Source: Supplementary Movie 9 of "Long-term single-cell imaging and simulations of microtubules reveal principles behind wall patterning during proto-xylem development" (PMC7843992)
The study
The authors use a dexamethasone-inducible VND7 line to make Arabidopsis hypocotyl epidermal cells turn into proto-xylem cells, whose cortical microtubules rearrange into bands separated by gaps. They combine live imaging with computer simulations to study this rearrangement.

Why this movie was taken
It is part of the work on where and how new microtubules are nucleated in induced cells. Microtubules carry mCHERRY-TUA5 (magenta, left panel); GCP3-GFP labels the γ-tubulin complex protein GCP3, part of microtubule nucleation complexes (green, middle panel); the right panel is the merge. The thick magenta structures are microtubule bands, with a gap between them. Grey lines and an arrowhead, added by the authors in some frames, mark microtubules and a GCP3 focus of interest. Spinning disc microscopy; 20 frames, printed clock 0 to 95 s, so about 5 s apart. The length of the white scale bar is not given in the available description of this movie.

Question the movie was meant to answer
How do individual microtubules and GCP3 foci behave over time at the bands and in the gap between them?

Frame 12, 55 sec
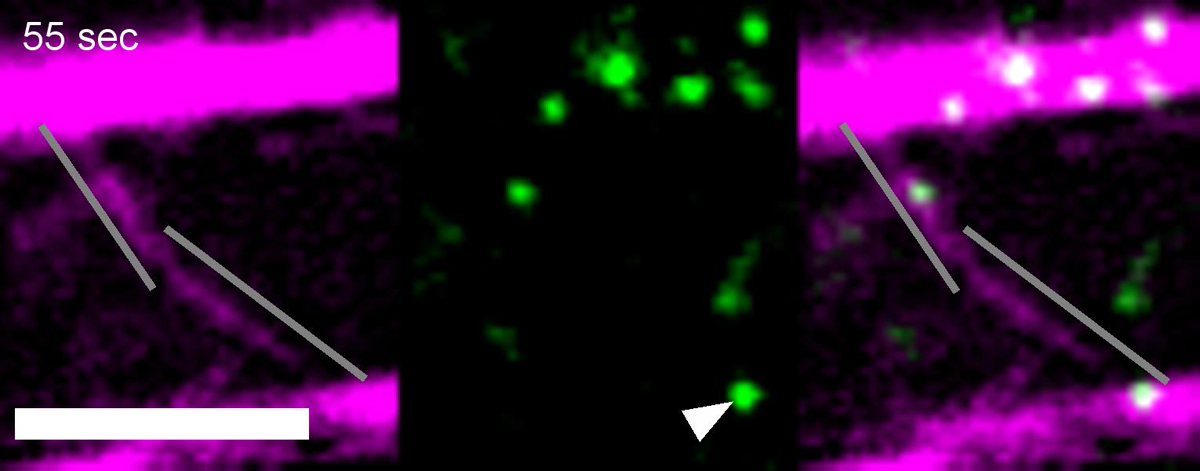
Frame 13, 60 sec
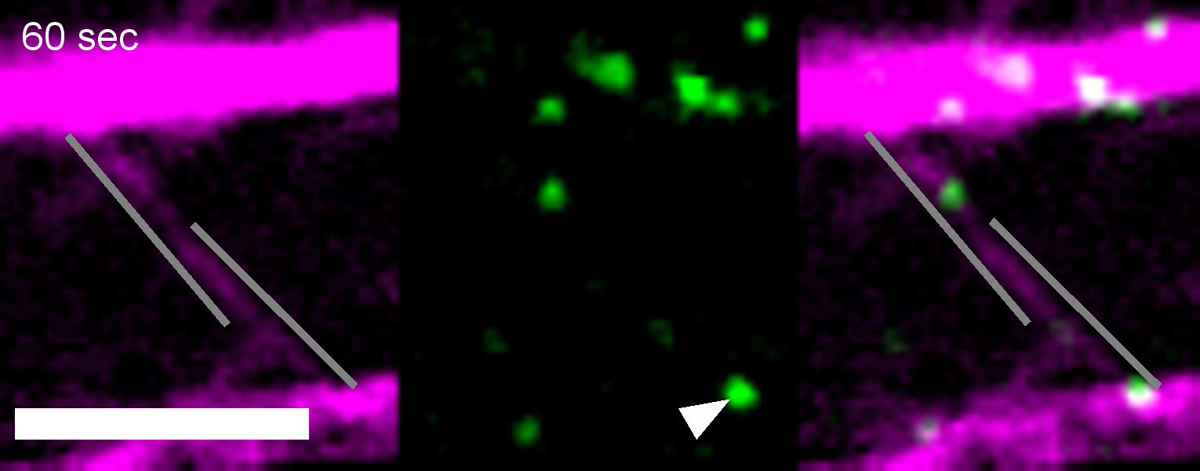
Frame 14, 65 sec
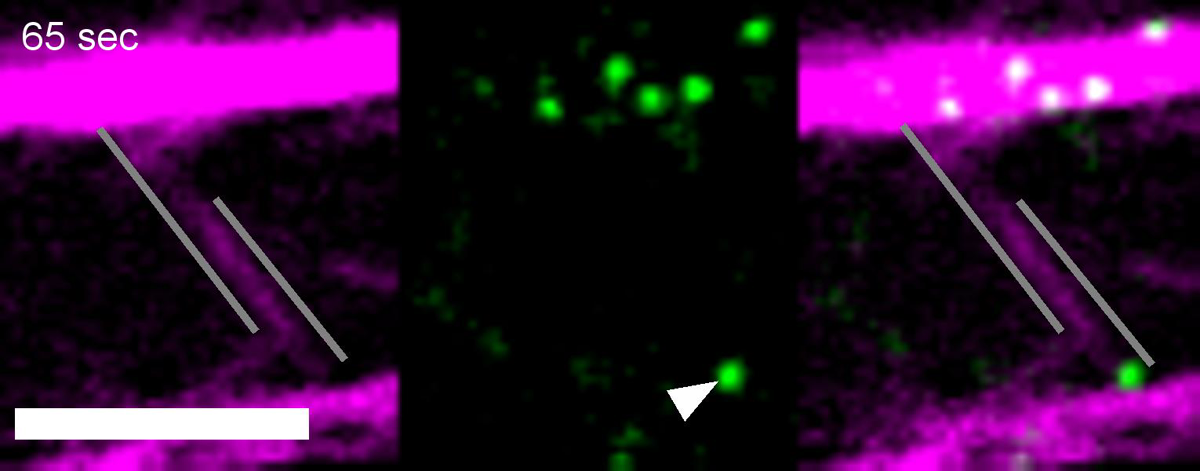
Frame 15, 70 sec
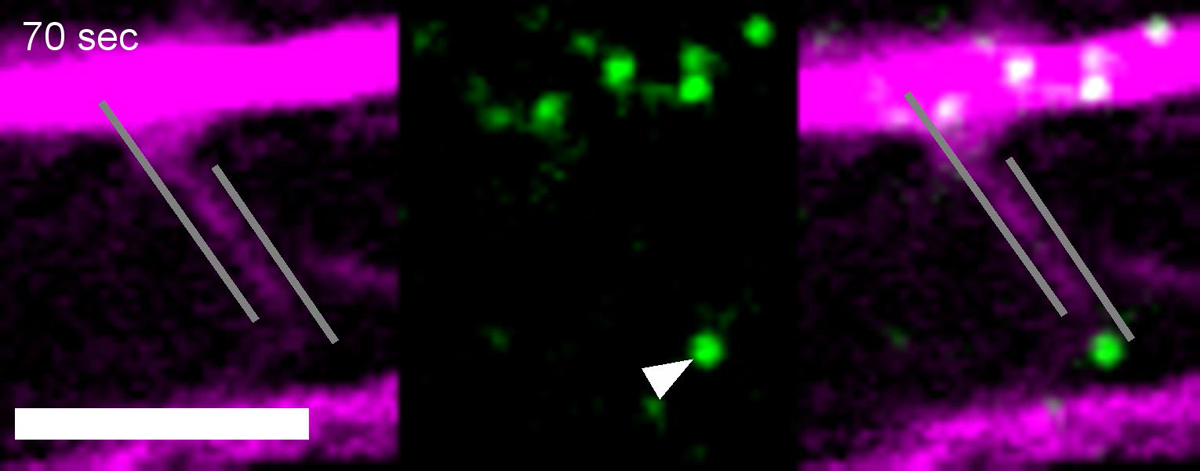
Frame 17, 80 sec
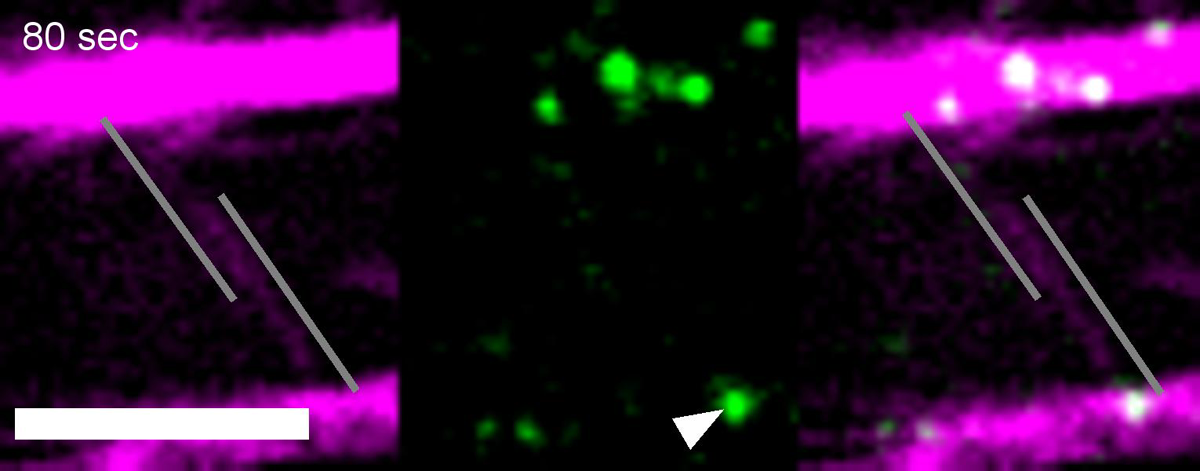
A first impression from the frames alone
Nucleating GCP3 complex is lifted off its parent band with its microtubule, then returns to almost the same site. Seen: the focus holds its place to 60 s, steps off the band at 65 s, lies about two focus widths away at 70 s, is dim and elongated at 75 s, is back on the band at 80 s and on its original site by 90 s. Upper-band foci do not move, so drift is excluded. Known: branching complexes are usually described as fixed on the parent until release or severing. Inference: the anchor (augmin, or the parent microtubule itself) may act as an extensible, recoiling tether. Alternatively one parent microtubule peels from the band edge with the complex on it and snaps back. The peeling version needs no elastic anchor and the notes did not weigh it.

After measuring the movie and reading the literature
Microtubule-starting complex leaves its band, then returns
In one event, a complex at the base of a new microtubule moves about one micrometre off its band into the gap and a complex is back at nearly the same place within about 10 seconds, which is the event the authors made this movie to show.

Arabidopsis cells turning into proto-xylem gather their cortical microtubules into bands. New microtubules nucleated at band edges can grow into the gaps. Here one grows up from a GCP3 focus on the lower band and meets another coming down from the upper band. The first reader noticed that the focus leaves the band and comes back.

The observation holds, for one event. The focus stays within about 0.1 µm of one place until 60 s, is 1.0 µm away in the gap at 70 s, still off the band at 75 s, back on it at 80 s and at the original site by 90 s. Three upper-band foci deviate by a median of 0.03-0.04 µm, so drift is ruled out. Only 1 of 4 marked foci in the induced movies does this, and none of the three other GCP3 movies repeats it.

Whether one complex makes the whole trip is likely but unproven. The old site is empty meanwhile, and an unrelated strong focus would lie so near the path in only 1-2% of frames. However, sampling is 5 s, intensities are clipped, and several unrelated gap foci appear just before.

The microtubule's part is less clear. At 65-70 s tubulin runs from near the focus into the bundle, but at 75-90 s no such link is visible. The bundle sweeps right as the focus moves left, as tension would predict, yet the bundle stays short after the focus returns. Pulling is therefore an inference, not a measurement.

The reader's elastic anchor is not supported: plant augmin is about 40 nm long against a 1 µm excursion. Peeling of a parent microtubule predicts a tubulin arc from focus to band. No continuous arc is seen at 70-75 s, although a single-looking microtubule is plain in the same frames. A passing dimming of the band edge keeps peeling as a minority view.

The source already reports this. Its legend says the bundle pulls on the GCP3, which is 'temporarily shifted into the gap region supposedly driven by relative microtubule sliding'. The text gives moving fractions and a mean sliding speed of 14 nm/s, and Figure 3j plots the fractions. What I add is the frame-by-frame path, with steps of about 70-180 nm/s, and the negative search for a tether. The nearest other paper opened, on Msd1-Wdr8, concerns anchoring and release. The finding is real, intended by the authors and already described, so it scores low.

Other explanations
1. Elastic augmin tether, about 3%. For: return close to the old site. Against: plant augmin is a 40-nm particle, the excursion is 1 µm. Augmin was not imaged.
2. Parent microtubule peels off the band edge carrying the complex and snaps back, about 20%. For: tubulin in the outer band strip falls at 70-75 s and recovers at 80-85 s (box at x=366: 220 at 60 s, 152 and 162, then 222 and 230), also beyond the focus, so it is not GFP bleed-through. Against: no continuous tubulin arc from focus to band at 70 or 75 s, while a single-looking microtubule gives 68-88 in the same frames; fan means are 0-16 except up to 30 at the far ends, and one direction at 70 s does not fall to background. The strip also dims at 95 s without a displaced focus. Motion blur could hide a thin arc; 65 s is uninformative because the focus is too near the band.
3. A different complex docks after the first leaves, about 20%. For: 5-s sampling, clipped intensity, strong unrelated gap foci at 40-60 s, and no visible bundle link at 75-90 s. Against: continuous path, one focus at a time, chance coincidence about 1-2% per frame.
4. Axial or focal shift of the band edge, about 5%. Upper-band foci stay in focus and in place.
5. Drift or splicing: excluded by the stationary foci.

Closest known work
PMC7843992 (opened; source): same event and a mechanism named. Left as new: only the frame-by-frame numbers and the negative tether test. 
PMC8211667 (opened): Msd1-Wdr8 stabilises the nucleation complex on the mother microtubule; passages read describe release by katanin or dissociation, not a 1-µm excursion with return.
PMC12748588 (opened): plant augmin structure, 40 nm; bears on the tether idea.
PMC11811878 (opened): protoxylem simulations citing the source; no GCP3 excursion in passages read.
PMC8583919 (search opening only): Arabidopsis kinesin-5 AtKRP125b slides microtubules; a candidate motor, not tested here.
Searches gave no closer report; they cover only openly licensed titles and abstracts.

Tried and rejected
Drift: rejected. 
GFP bleed-through as cause of the tubulin dip: rejected, boxes at x=366 and 388 away from the focus also change. 
Tether or peeled loop: radial tubulin profiles with a control in the same frames; none continuous at 70-75 s. 
My earlier statement that the bundle's lower end is back at the band edge with the focus: withdrawn; the profile shows the link at 65-70 s only, not at 75-90 s. 
Repeats: one apparent return in Movie 7 (0.39 µm at frame 20) lies by a large bright focus appearing beside it and is read as a linking error.

